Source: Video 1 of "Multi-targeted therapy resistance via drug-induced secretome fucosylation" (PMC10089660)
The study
The authors ask how targeted cancer drugs change the sugars (fucose) on proteins that tumour cells secrete, and whether this affects drug-resistant cells. To model a tumour under therapy in a dish, they mix a small share (about 1%) of drug-resistant cells into a large pool (about 99%) of drug-sensitive cells of the same line.

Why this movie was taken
It shows the mixed 3D culture from its early stage, with live confocal imaging started before the cells had settled. Green is CellTracker-Green, marking H1993 human lung cancer cells (sensitive to the EGFR inhibitor gefitinib); red is CellTracker-Red, marking H1993-GR, a gefitinib-resistant clone derived from them. The trackers label whole cells and do not report a protein. Single panel, both colours merged. The caption names no drug; whether gefitinib was present is unsure. The printed clock runs from 00:00 to 24:00, taken as hours:minutes because the caption says 24 hr. No scale bar is printed.

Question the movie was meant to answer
How do the mixed green and red cells arrange themselves in 3D culture over one day, and where is each population found?

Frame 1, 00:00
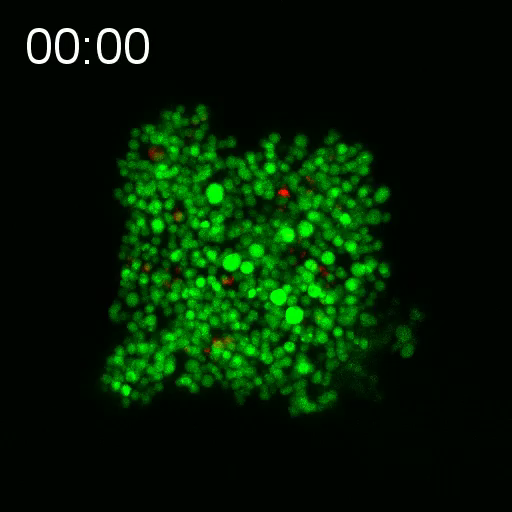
The culture is a miniature tumour under assembly: about 99% gefitinib-sensitive H1993 lung carcinoma cells with about 1% of their resistant derivative, H1993-GR. Freshly dissociated carcinoma cells in non-adherent 3D culture generally touch by chance first, then join through cadherin junctions, and cortical actomyosin tension pulls the aggregate into a compact spheroid. Differences in adhesion or tension can sort two populations, so the movie asks whether the resistant minority stays dispersed, clusters, or moves to the core or rim. CellTracker dyes are held inside cells and thinned by division, so they report lineage, not drug response.

At the start, the cells form a loose heap rather than a tissue. Most sensitive cells are still round and individually distinct, with dark gaps between them, a ragged edge and a few outliers, so cohesion is weak. The squarish outline probably reflects how the cells settled in the well. A few sensitive cells are large and very bright, perhaps through heavier dye loading. H1993-GR cells are scattered singly or in small groups through the heap, with no obvious preference for centre or edge. Some are dim or irregular, and some overlap sensitive-cell signal; they may lie partly out of focus, or some may be damaged.

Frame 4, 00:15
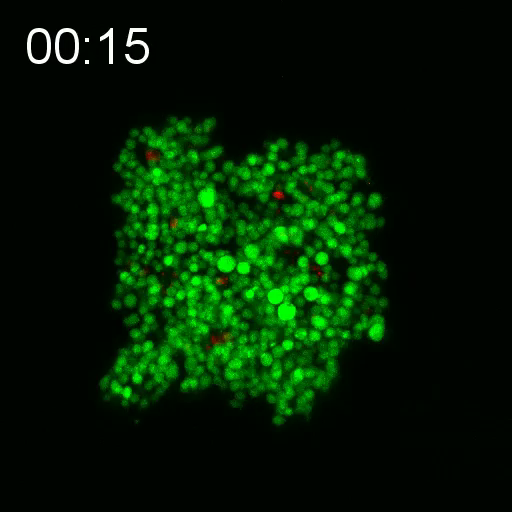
The sensitive cells are still settling and making their first contacts, and the heap has begun to draw together unevenly without yet compacting. A small outlying group beside the main mass appears to have been drawn in: a bright clump now abuts that flank, having moved much farther than the slight common shift of its neighbours. Two large bright sensitive cells that were apart now touch. Elsewhere, dark clefts have opened or widened between cells that remain round, so the heap is rearranging into loosely linked patches.

Fifteen minutes is enough for nascent cadherin contacts and local cortical pulling, as known from other aggregating epithelial cells, but gravity and medium flow could produce much of this. Cells moving through the focal plane could also explain some gaps and the loss of one bright cell.

The recognisable H1993-GR cells mostly keep their neighbours and move with them, so they are being carried passively, with no sign of sorting.

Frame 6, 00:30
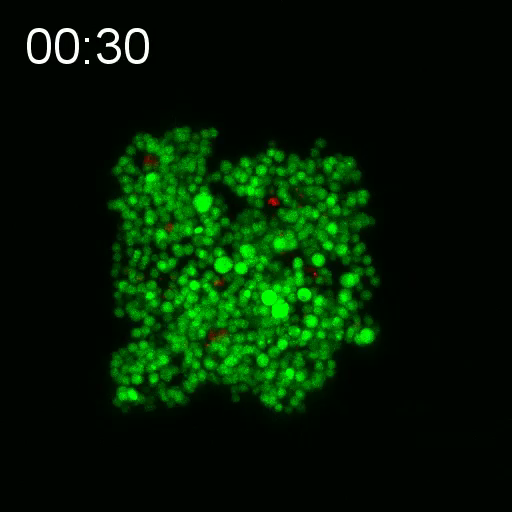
The sensitive cells are now pulling the heap together as a whole: its upper and lower edges move toward each other, the right flank moves inward, and the outline shrinks by several percent in each direction. The lower-left lobe also swings in toward the main mass. Inward movement from opposing sides cannot be explained by stage drift alone, which strengthens the case for aggregation. Cortical tension pulling on young adhesions is the probable cause, though cells sliding down a curved well floor would look similar.

Cohesion is still patchy. Near the top, the cleft between two patches has widened, as expected if each patch contracts faster than bonds form between them, although cells could also have left the focal plane there. Most cells remain round, and the two large bright ones stay in contact.

The recognisable H1993-GR cells move inward with their neighbours and remain scattered, so compaction is carrying them without visible sorting.

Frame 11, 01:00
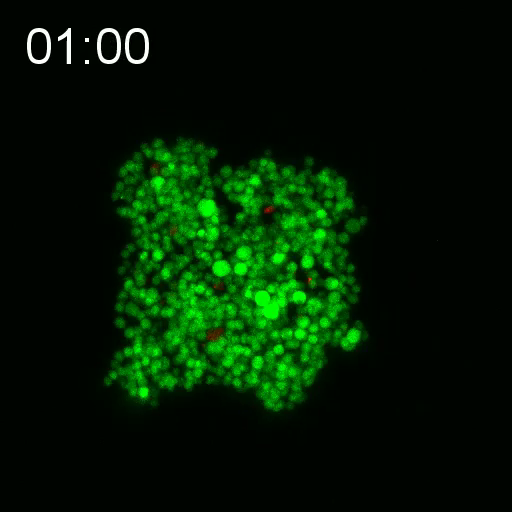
The sensitive cells keep drawing the aggregate together, and separate patches now begin to merge. The cleft near the top narrows: the large bright cell on one side and the H1993-GR cell on the other move toward each other, reversing the earlier widening. The notch above the lower-left lobe also largely fills as that lobe moves in, and a lone cell that appeared beside it now touches its tip. The right flank and its bright clump shift inward too.

Spacing shrinks across the aggregate, but the two bright central cells beside each other hold their distance, so gaps and loose patches close more than cells squeeze. Strengthening contacts under cortical tension probably drive this, with settling still possible. Cells stay round and the edge stays knobbly, so this is not yet a compact spheroid.

The H1993-GR cells move inward in keeping with their surroundings and remain scattered, so there is still no sorting. Several look dimmer or smaller, and faint specks fade. Focus shift, bleaching or overlying sensitive cells could explain this, so it is not evidence of death.

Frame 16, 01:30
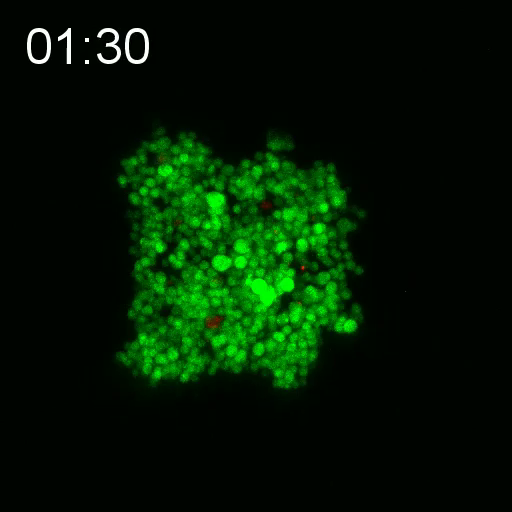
The sensitive cells keep contracting the aggregate, and the patches are knitting into one mass. Recognisable cells on the left and right flanks converge, and the lower lobes draw up faster than the culture's slight common drift. The upper cleft closes further as the bright cell beside it and the H1993-GR cell opposite approach each other. A third bright sensitive cell nears the touching pair, while the two central neighbours keep their spacing, so gaps still close more than cells squeeze.

In the lower half, the sensitive cells look more continuous, probably through tighter packing and stacking, though blur from cells above or below the focal plane could contribute. Gaps remain or open on the left flank, so tension is still uneven. A dim group newly seen at the upper rim may be floating cells arriving or cells rising into focus.

The H1993-GR cells ride inward, still scattered. One near the centre has almost faded beneath sensitive-cell signal, probably buried or out of focus. No sorting is evident.

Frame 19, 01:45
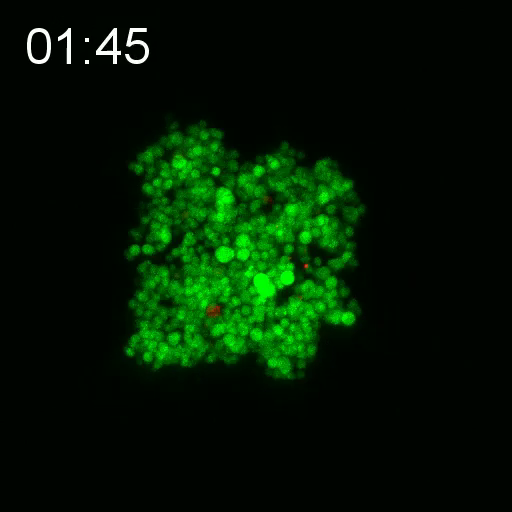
The sensitive cells keep compacting, but patches of the aggregate are now moving as semi-coherent units. The upper-left lobe swings inward over the mass, faster than the common upward drift, while the lower lobes draw up and their edge smooths. Recognisable cells in the upper-left and lower halves converge by about 5%. The upper cleft narrows further, and the central neighbours still hold their spacing.

Contraction also opens tears: a cleft now cuts in from the left flank beneath the swinging lobe, and gaps widen on the right flank. Tension within each cohesive patch probably outpaces bonding at weak seams, although cells could also have left the focal plane. The dim group at the upper rim is no longer distinct, so it may have joined the edge or passed through focus.

The H1993-GR cells move with their patches. The one in the upper cleft dims as sensitive-cell signal overlaps it, probably through enclosure or a focus change rather than sorting.

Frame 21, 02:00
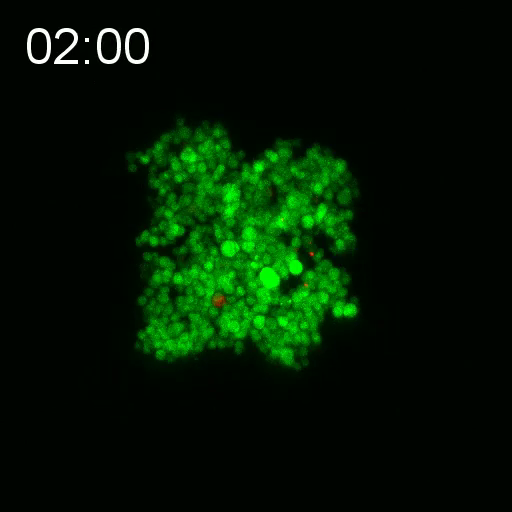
The sensitive cells keep pulling the aggregate inward, now mainly across its width. The left flank advances faster than the centre while the right flank barely moves, so the flanks converge and the mass narrows by about 5%. The lower lobes also rise faster than the upper edge. Neighbouring cells keep their spacing, yet the inner tissue draws in about as much as the outer lobes, so cells are closing gaps and probably piling up in depth rather than squeezing one another.

The sensitive cells now form a four-lobed mass, with indentations or clefts on all sides. A deeper notch separates the lower lobes, and the flank clefts persist. Probably each lobe contracts around its own contacts faster than bonds bridge the seams. The touching bright pair takes a rounder joint outline, consistent with tighter adhesion or overlap in depth, while the third bright cell has drawn no closer.

The large H1993-GR cell travels inward with its neighbours, and the one in the upper cleft is nearly hidden. The specks beside the right cleft are far smaller than cells, so they may be fragments or partial sections. Sorting is still not evident.

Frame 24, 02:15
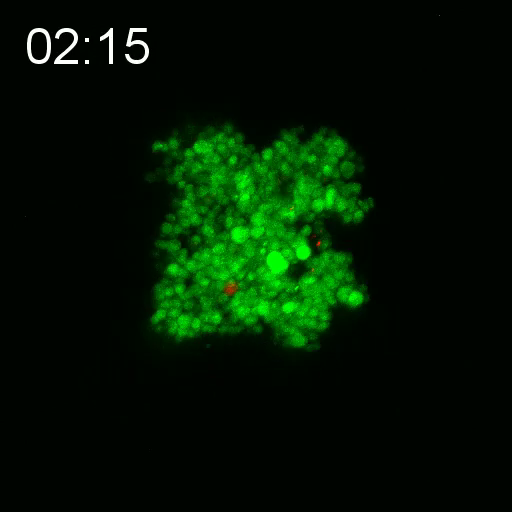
The sensitive cells keep compacting, but the aggregate is closing its left seams while tearing further on the right. The left-flank cleft has largely filled, and the lower-left lobe swings inward and upward faster than the common drift. With the lower notch now shallower, the mass loses roughly 8% of its height. The two central neighbours again hold their spacing, so cells are still gathering more than squeezing.

On the right, the upper lobe's outer edge rises about twice as fast as the centre, while its inner cells follow the drift, so the lobe appears to pivot outward. The cleft below it widens into a broad open bay, and overall width barely falls. Because recognisable cells move apart, focus loss alone cannot explain this. The lobe's own contraction probably exceeds the strength of the few bonds across that seam, although medium flow could contribute.

The large H1993-GR cell travels with its neighbours, and the one in the upper cleft remains faint beside a reopened gap. Sorting is still not evident.

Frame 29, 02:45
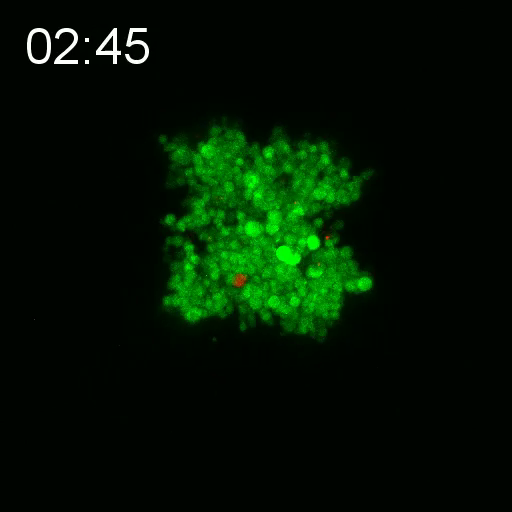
The sensitive cells keep drawing the lobes together, now mainly across the top. The upper-right lobe moves inward as the centre drifts the opposite way, narrowing the upper notch, while the left flank advances and overall width falls by about 5%. The lower-left lobe rises although the upper-left lobe hardly does, so they also converge. The pocket beside the third bright cell fills with sensitive cells, through closure or cells entering focus.

Bonding at the seams is still reversible: the left-flank cleft that had seemed to close is open again, so that closure did not last. The right bay stays open, its upper and lower lips still far apart. Probably each lobe's contraction outcompetes its few bridging contacts.

The touching bright pair again shows two bodies side by side, so its earlier rounder outline was probably overlap in depth rather than tighter adhesion.

The large H1993-GR cell moves with its neighbours, without visible sorting.

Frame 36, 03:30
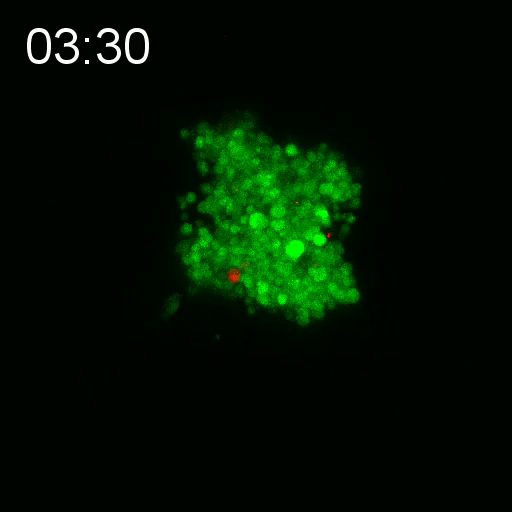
The sensitive cells have begun to turn together as one loosely joined body while still compacting. Most of the mass circles the centre by about 8-12°, clockwise in this view and at every step of the interval, so former lobes now transmit motion to one another; only the upper-right part lags, at 2-5°. Uneven pulling between lobes could generate this torque, but flow or settling in the well could also turn a cohesive mass. The central bright cells turn less too, perhaps because they lie at another depth or the aggregate shears internally.

Width falls by over 10%, partly through loss of the thin right-hand projection. The lower-left lobe draws up strongly, the upper and lower notches flatten into oblique edges, and the right bay narrows, suggesting stronger bridging. The touching bright pair again overlaps as one round body. A dim body newly outside the lower-left edge may be shed or drifting cells.

The large H1993-GR cell now lies nearer the lower edge, mainly because that lobe retracted past it. A faint H1993-GR signal appears beside it, probably entering focus, so neither shows sorting.

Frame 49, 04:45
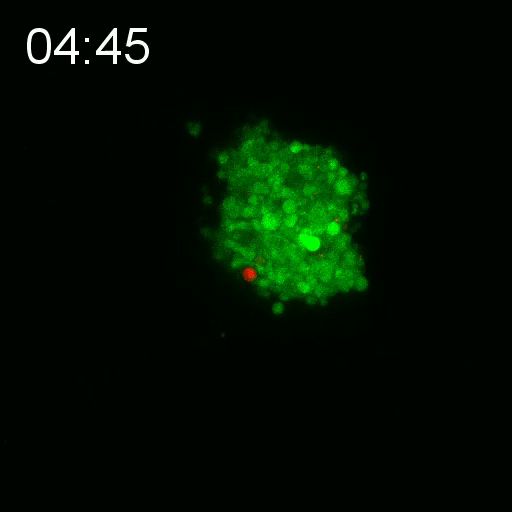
The sensitive cells have pulled the four-lobed heap into a more rounded, continuous aggregate, and the main mass loses roughly a tenth of its diameter, or a fifth of its area. The left flank does most of this: its lobes draw in, the cleft between them largely fills, and single edge cells blur, so focus loss accounts for part of the narrowing. Recognisable cells across the lower half converge, yet the bright central cells hold most of their spacing. Borders between inner cells are harder to see, probably as junctions broaden and cells flatten together, though stacking would look similar.

The turning also reverses. Until about 04:00 the outer cells still creep a degree or two clockwise; then the mass swings back by 5-6° at nearly every radius, and the bright central pair by about 10°. It therefore moves largely as one body, but without a sustained direction, which fits uneven pulling or a rocking aggregate better than a steady drive. A cell at the upper-left corner is left behind as its lobe retracts, showing that some contacts still fail.

The large H1993-GR cell now sits on the lower-left rim but keeps its faint H1993-GR neighbour beside it. Sensitive cells outside it retracted or left focus, so this is probably passive exposure, not demonstrated sorting.

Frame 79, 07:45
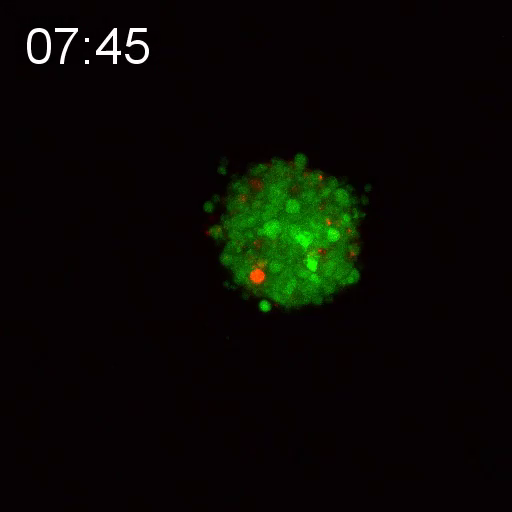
The sensitive cells have made the aggregate nearly round in outline, and compaction is now slowing. Height falls by about 15%, mostly in the first two hours, while width changes little. The upper lobe sinks, the right bay nearly fills and the outline smooths. Recognisable cells near the rim converge by about 15%, yet central neighbours keep their spacing and barely turn. Rounding is the expected outcome of cortical tension and adhesion minimising exposed surface, now probably opposed by packed cells. Depth is not seen: aggregates of two mouse mammary lines were still disc-shaped at 24 hours (PMC6361217). The cell left behind at the upper left lies closer to the mass.

The touching bright pair separates, and both cells become irregular; deformation, damage or partial focus loss could explain this.

Many H1993-GR cells and specks appear at once at 05:00, when the haze around the aggregate also vanishes, so an imaging change reveals cells already present rather than proliferation; cells that faded earlier were probably not lost. Between 06:00 and 06:15 the large H1993-GR cell passes from the rim to just inside and gains overlapping sensitive-cell signal, while a dim one at the upper-left rim gives way to one inside the edge. Changing together, they point more to tilting or a focal shift than to recovery by neighbours. H1993-GR cells remain scattered, many peripheral, without demonstrated sorting.

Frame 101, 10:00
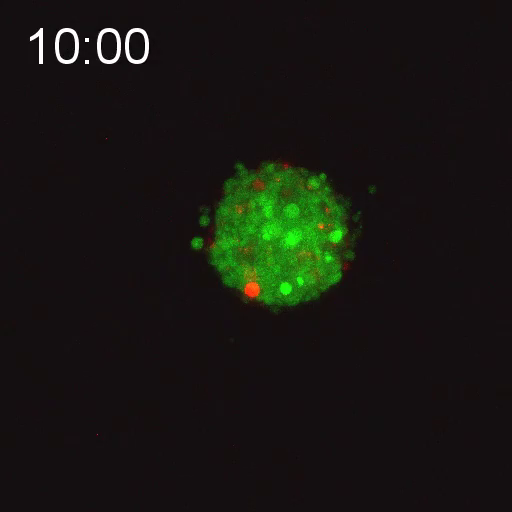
The sensitive cells have nearly finished rounding up and now mainly smooth and seal the spheroid. Overall size falls only slightly, its edge becomes more even, and inner borders stay hard to see, so junctions have probably broadened while tightly packed cells resist further shrinkage. A protruding cell at the top sinks into the upper-right rim, and the upper-left straggler comes to touch the mass. A lone bright sensitive cell below meets the large H1993-GR cell, then slides past it to lie inside the outline, either incorporated or attached above or below. Left and right stragglers remain outside, so recruitment is incomplete.

Cells still rearrange: the bright cell on the right moves from the interior to the rim. The lower of the two irregular bright cells shifts rightward, stretches and is no longer recognisable, through focus loss or damage.

From about 08:00 the large H1993-GR cell drifts steadily back to the lower-left rim with its faint neighbour, so its place inside the edge was temporary. Other H1993-GR signals remain both inside and peripheral; brighter channel background makes new rim signals weak evidence for sorting.

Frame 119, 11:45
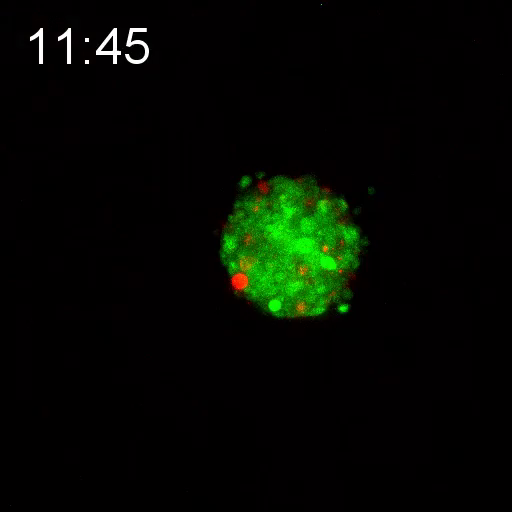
The spheroid has almost stopped shrinking, losing at most 2-3% of its diameter, and now moves as a cohesive body. It turns only about 7° in the first hour, then its lower half swings a further 14-20° clockwise in this view within 45 minutes. The large H1993-GR cell, the bright sensitive cell at the lower rim and those on the right all circle in the same sense, so contacts now carry force across much of the aggregate.

The upper part turns less, and the bright right-hand cell moves inward to the central one as it stretches. The mass is therefore probably tilting out of plane or shearing inside. Uneven traction, settling or medium flow could each drive this.

Rim recruitment continues: the left straggler disappears as a bright cell appears on the adjacent rim, probably the same cell. Upper-left stragglers are swept along the edge, while a right-hand sensitive cell shifts outward until it protrudes.

The large H1993-GR cell stays at the rim beside its faint neighbour as both turn. Others remain inside and peripheral, so they are carried along, not visibly sorted.

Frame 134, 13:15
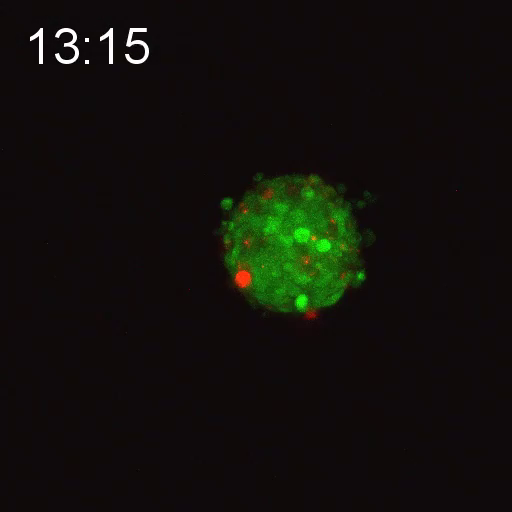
The spheroid has kept its size for another 90 minutes but now turns back on itself, with cells moving at different rates. The bright sensitive cell at the lower rim, the right-hand one inside and the stragglers at the lower right and upper left all circle 20-25° counter-clockwise, against the preceding swing. Such a reversal suggests rocking or shifting traction rather than steady spinning. Yet the large H1993-GR cell, which swung with the rim before, moves only a few degrees and does not turn back. The mass is therefore not a rigid body: it shears, or tilts so that its displacement is hidden in depth. Junctions probably hold cells together while still letting them exchange neighbours. The right-hand bright cell, earlier stretched, is round again, so that deformation was reversible.

An H1993-GR cell near the lower edge, at first overlapping sensitive-cell signal, emerges outside the rim by about 12:30 and stays there. Weak adhesion could expel it, but tilting could simply expose it, and other H1993-GR cells remain inside, so one cell does not show sorting.

The lower outline is smooth, while stragglers persist around the upper and right rim.

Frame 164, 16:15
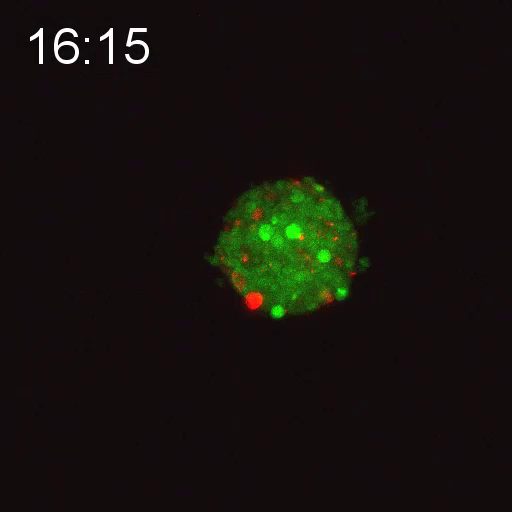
The spheroid has stopped compacting but stays internally fluid: it holds its size while cells slip past one another. For roughly the first hour, the bright sensitive cell at the lower rim circles toward the large H1993-GR cell, which barely shifts. Both then travel back the other way along the rim, the H1993-GR cell faster, so they end up close together. The two bright interior cells separate by over half, mostly in the first 90 minutes. Junction turnover probably lets neighbours exchange, though tilting in depth would also change these spacings.

The H1993-GR cell outside the lower rim stays there until about 14:45, then moves along the edge and ends inside the outline, overlapping sensitive-cell signal. Re-entry or tilting could explain this; either way, lasting expulsion is now less likely. Other H1993-GR cells remain both peripheral and interior, without clear sorting.

The upper-left stragglers sweep along the left rim and dim, leaving a smoother upper edge, but faint cells persist on the right, so recruitment remains incomplete.

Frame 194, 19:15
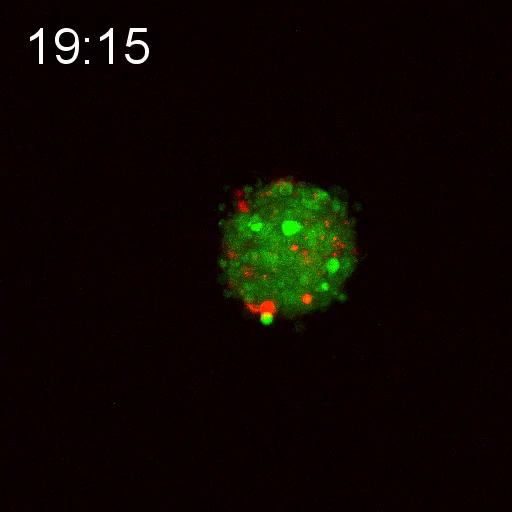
The spheroid keeps its size but stays fluid, and its surface has not finished sealing. The outline, smoothest around 15:00-16:15, becomes knobbly again as small round sensitive cells or fragments stud much of the upper and left rim. Weakly bonded cells pushed to the surface, blebs or dying cells are possible; so is a tilt exposing them, and the edge is no rougher than it was before 14:00, so this is not clear loosening.

The large H1993-GR cell and the bright sensitive cell at the lower rim meet by 17:45 and stay together, overlapping at the end. The faint H1993-GR neighbour becomes a thin strip along the edge, either flattened or seen side-on. Inside, the central bright cell and its right-hand neighbour drift apart by over 40%, so neighbour exchange or tilting continues.

Cells also change depth. An H1993-GR cell inside the upper left reaches the rim by 17:45, while the bright lower-right straggler shifts from outside to inside by 18:15. At that same time an H1993-GR cell just inside the lower-right edge brightens nearly threefold within 15 minutes, so it comes into focus; it is probably the one that had left the rim and returned. Several prominent H1993-GR cells now sit peripherally, a hint of rim bias, but others remain interior, so sorting is still unproven.

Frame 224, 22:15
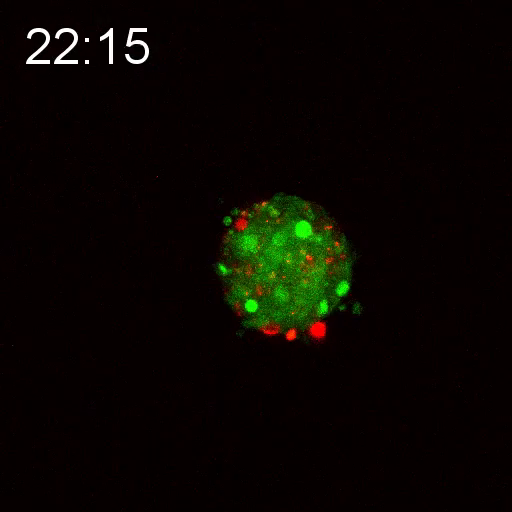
The spheroid keeps its size and stays fluid at the surface, where prominent H1993-GR cells now sit farther outward. By 20:45 the large one bulges beyond the sensitive-cell edge, and by 21:15 a smaller one, previously overlapping sensitive-cell signal inside, has emerged beside it. Weaker cohesion with sensitive neighbours would favour this, but tilting could also expose them. The rim hint is therefore stronger yet not proof: a bright sensitive cell also moves from the interior to the left rim and narrows there, while small H1993-GR signals persist inside.

Rim cells first turn slightly one way, then reverse after about 20:45 and circle roughly 20-40°. The large H1993-GR cell travels fastest, passing the smaller one and separating from its strip-like neighbour, so these contacts are not fixed. Its pairing with the bright sensitive cell was also transient: by 19:45 that cell is gone from the rim and a similar one lies inside, possibly the same cell.

Much of the upper rim is smoother, though a few loose bodies remain.

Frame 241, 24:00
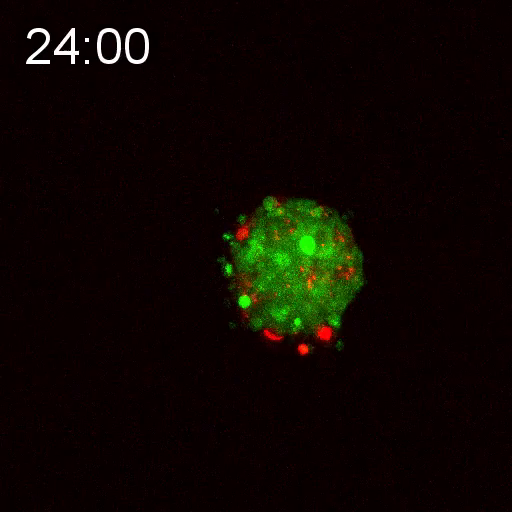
The spheroid ends the day cohesive and steady in size but with its surface still unsettled, the prominent H1993-GR cells lying peripherally. The smaller lower H1993-GR cell first rejoins its strip-like neighbour, by 22:45, then by 23:30 lies beyond the edge across a dark gap, which persists at 24:00. Weak adhesion may have released it, though it could remain attached out of plane; it is probably the cell that left the rim and returned hours earlier, so this exit may not be final either. The strip stays pressed along the edge as a crescent.

Surface cells still slip past one another: the bright sensitive cell on the right circles about 30°, mostly after 23:00, toward the nearly stationary large H1993-GR cell, then dims, probably leaving focus. The main mass shifts rightward while left-rim cells lag and protrude, and the lower-right edge flattens, suggesting uneven traction or tilting.

Overall, sensitive cells form the body, while large H1993-GR cells favour the rim. Small H1993-GR signals, perhaps fragments or partial sections, persist inside, so rim bias is supported but active sorting is unproven.

